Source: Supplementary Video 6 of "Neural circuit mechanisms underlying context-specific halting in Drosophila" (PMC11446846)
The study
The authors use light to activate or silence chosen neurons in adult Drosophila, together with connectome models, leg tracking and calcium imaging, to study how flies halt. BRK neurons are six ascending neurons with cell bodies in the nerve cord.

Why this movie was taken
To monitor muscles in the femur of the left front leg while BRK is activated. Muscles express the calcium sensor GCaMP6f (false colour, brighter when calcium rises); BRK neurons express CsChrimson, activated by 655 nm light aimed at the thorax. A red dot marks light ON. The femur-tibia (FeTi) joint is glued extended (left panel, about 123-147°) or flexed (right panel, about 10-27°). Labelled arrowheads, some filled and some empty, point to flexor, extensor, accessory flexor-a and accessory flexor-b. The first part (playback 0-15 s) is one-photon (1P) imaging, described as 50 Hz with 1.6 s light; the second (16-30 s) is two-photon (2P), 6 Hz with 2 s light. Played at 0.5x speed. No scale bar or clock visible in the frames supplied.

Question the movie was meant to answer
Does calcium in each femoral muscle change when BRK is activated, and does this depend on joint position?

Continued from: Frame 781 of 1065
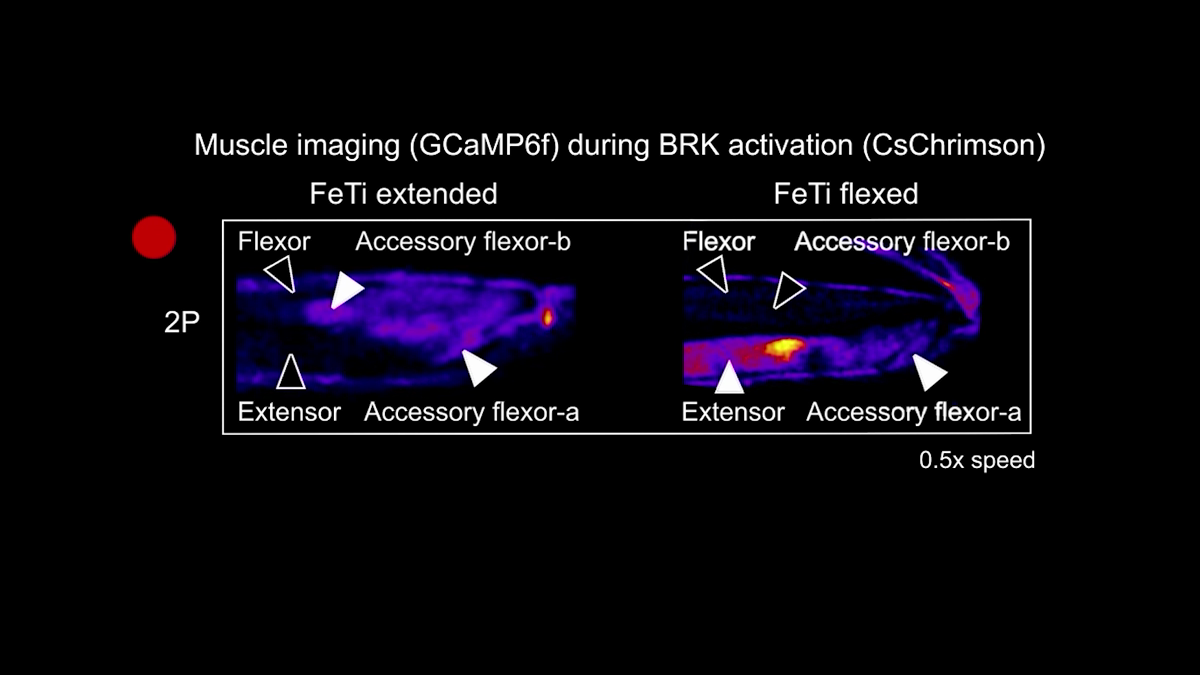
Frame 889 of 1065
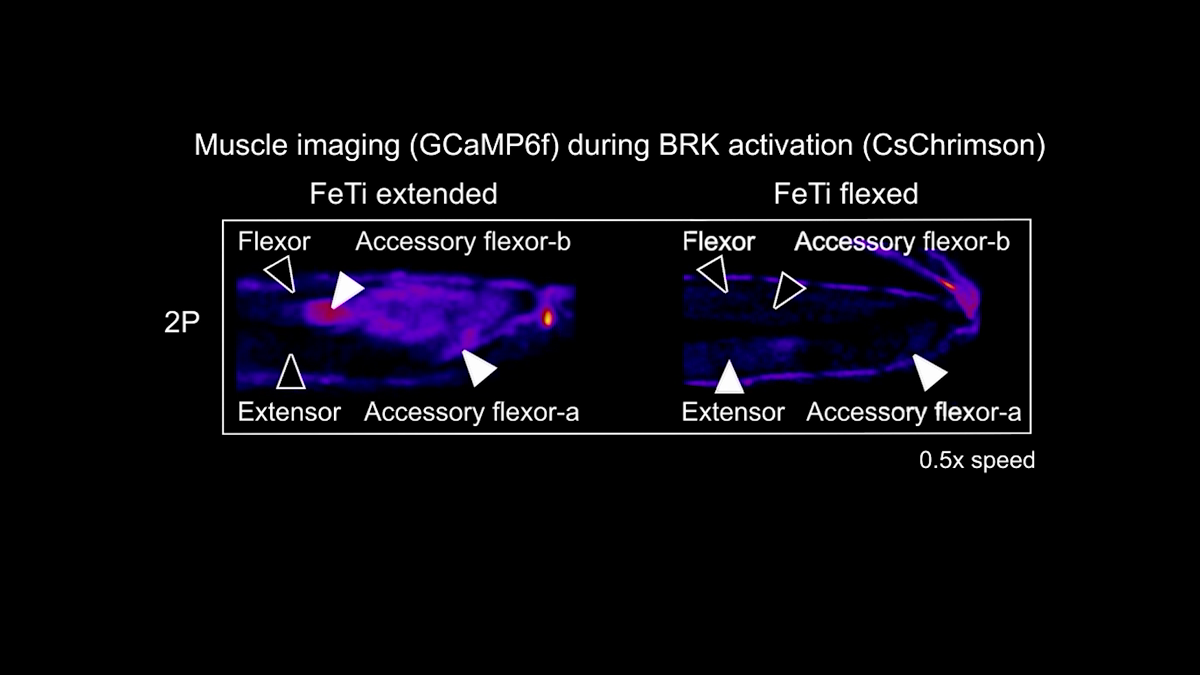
Under constant BRK drive, the flexed leg's extensor splits into a pulsing and a sustained part. GCaMP6f in the broad proximal territory does not fade smoothly: it halves, returns almost to its first level, falls again, partly revives and then sinks close to rest by light-off, with pulses about 0.3 and 0.45 s of real time apart. Meanwhile the distal focus stays near its peak and accessory flexor-a holds a modest level. The femur stays still through these pulses, so whole-leg movement or failing BRK drive does not explain them, and bleaching could not reverse. Separate motor units are more likely, one firing in waning bursts and one tonically; in stick insects, spatially separated slow extensor fibres are the ones active during posture (PMC3823925). The 6 Hz sampling could miss faster bursts, and local fibre shifts could contribute.

In the extended leg, accessory flexors a and b instead keep building until about light-off, with accessory flexor-b doubling. Within half a second of light-off, the flexed leg has gone nearly dark, while both accessory flexors in the extended leg have only begun to fall and accessory flexor-b is brightest. Because both legs carry the same sensor, its kinetics alone cannot explain the difference; lingering motor firing or slower calcium clearance probably does. My earlier claim that activity needs continued BRK input therefore fits the flexed leg better.

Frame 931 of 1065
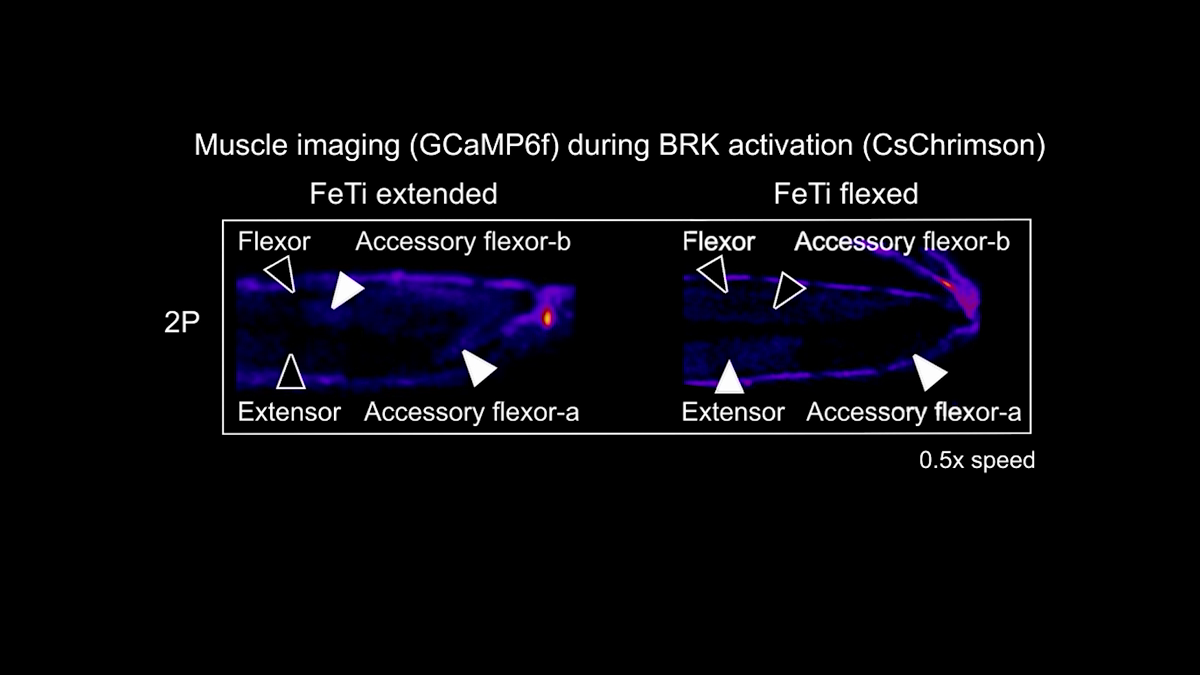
The accessory flexors of the extended leg now relax almost fully, so BRK-evoked activity outlasts the light there only by a tail of about a second of real time. Over about 0.6 s, GCaMP6f falls at accessory flexor-b, along the mid-femur and at accessory flexor-a together, and nears baseline. The broad mid-femur signal thins first, leaving the accessory flexor-b focus, a streak beneath the flexor-side wall and the oblique accessory flexor-a band as the last faint traces; the joint glow holds, as expected if it is not muscle calcium.

A shared, smooth decline without new bursts fits waning motor drive plus calcium clearance and sensor unbinding, though 6 Hz sampling could hide brief firing. I therefore soften my last note's doubt: activity needs continued BRK input in both postures, with slower shutdown in the extended leg. The flexed leg loses its last faint extensor residue and stays quiet. Neither leg shows rebound or a switch to opposing muscles.

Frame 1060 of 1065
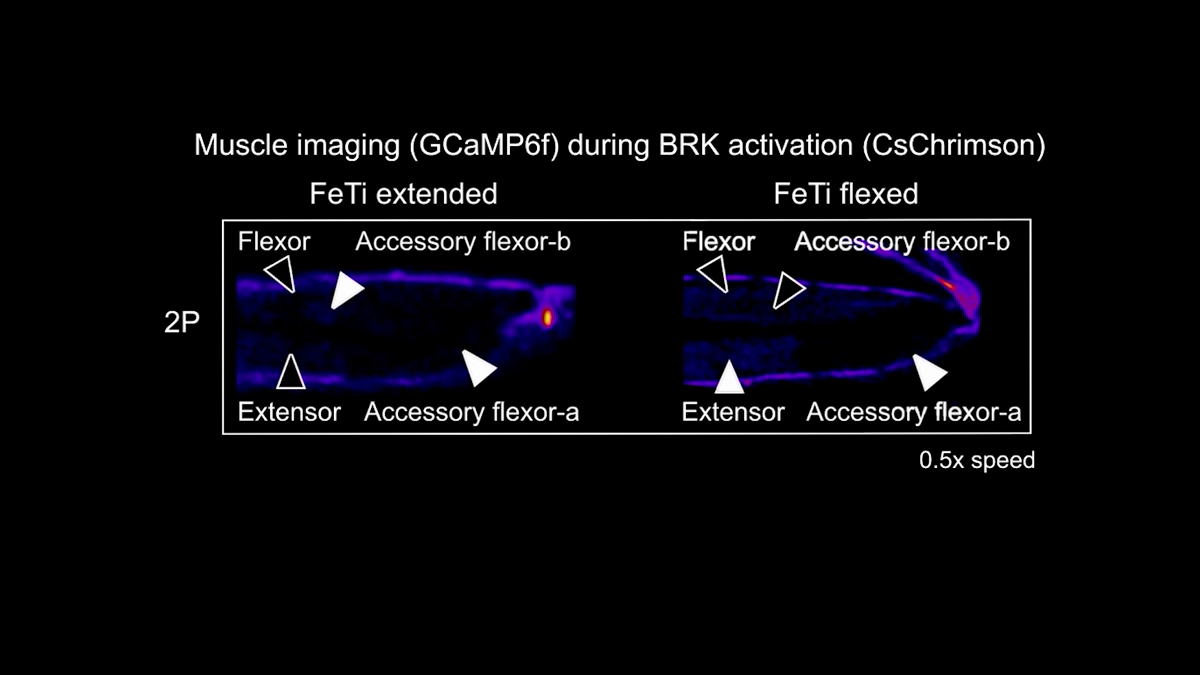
The femoral muscles finish relaxing and stay at rest for roughly the last second of real time. In the extended leg, the oblique accessory flexor-a band is nearly gone within about 0.3 s and lost by about 0.6 s, while the streak beneath the flexor-side wall fades more slowly, lingering faintly until about 1 s; the interior then only flickers. The flexed leg holds its faint extensor and flexor-side territories, much as before the light, so these probably reflect resting sensor. Neither leg shows a late burst or rebound, which fits motor drive that ends with BRK input plus a calcium and sensor tail.

Across both recordings, BRK activation engages accessory flexor-a in either posture, with accessory flexor-b when extended and extensor when flexed, while the main flexor stays silent. This matches the filled arrowheads. Position feedback probably selects the partner, giving a posture-dependent brake against joint movement, although calcium does not measure force or stiffness, and few trials are shown.

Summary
BRK neurons do not contact muscle themselves, so their activation probably reaches the femur through nerve-cord motor circuits. Muscle calcium, reported by GCaMP6f, then rises where motor neurons fire. In the one-photon recording, the muscles were quiet for about 1.6 s of real time before light. Activity then rose within about 0.25 s of onset (by frame 133): strongly from accessory flexor-a to the extensor in the flexed leg, and weakly between the accessory flexors in the extended leg. Flexed accessory flexor-a peaked at about 0.5 s and sagged while the extensor climbed until about 1.3 s; both fell before the light mark ended. The extended leg held a plateau. After light-off the flexed leg settled within about 1 s, the extended leg about twice as slowly.

The two-photon recording separated these muscles better. After about 2 s of rest, accessory flexors a and b responded in the extended leg (frame 760). In the flexed leg, an extensor focus and a weaker accessory flexor-a haze appeared together by about 0.4 s, followed by broad extensor activity (frame 781). The flexed leg was nearly dark within 0.5 s of light-off, whereas the extended leg took about a second or more. Neither rebounded. Position feedback probably selects the accessory flexor-a partner, stiffening the joint against movement.

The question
Muscle calcium does change with BRK activation, and the pattern differs with joint position. Accessory flexor-a rises in both postures, accessory flexor-b only when extended and the extensor only when flexed; the main flexor shows no clear response. Frames 760 and 781 show this best, against baselines at 571 and 1060; the one-photon part agrees but blurs neighbouring muscles. The movie answers clearly for these examples, but only partly in general: few trials are shown, without a CsChrimson-negative control, and it is unclear whether both postures come from one fly. Faint resting sensor is visible on the flexor side of both legs and in the extended leg's extensor, so their non-responses are probably real in this plane. The same paper's Supplementary Video 7 supports this: there the main flexor brightens strongly before the light and dims during BRK activation, so the sensor can report it.

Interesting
First, the flexed leg's extensor divides: under constant light its broad proximal territory pulses two or three times and wanes while a distal focus persists (frames 781 to 889). This could reflect a bursting and a tonic motor unit. I am moderately confident in the pattern, less in the cause, since 6 Hz sampling is slow and fibres could shift locally. Fast volumetric imaging with sensor in single extensor motor neurons would test it.

Second, the extended leg's accessory flexors outlast the flexed leg's muscles after light-off in both recordings. Lingering motor firing or slower calcium clearance could explain this. Confidence is moderate, from two trials per posture. Motor neuron recordings, and direct motor neuron stimulation at both angles, would separate these causes.

Third, accessory flexors respond without the main flexor, suggesting BRK favours holding over strong bending. In other work, distal femur flexor fibres are served by slow motor neurons that produce little force per spike and are excited by passive tibia extension (PMC7347388), which fits a resistance-like hold. Confidence is moderate for the pattern and low for the function, and that these fibres are the accessory flexors is my inference. Testing would pair force measurements with selective silencing of accessory flexor motor neurons.

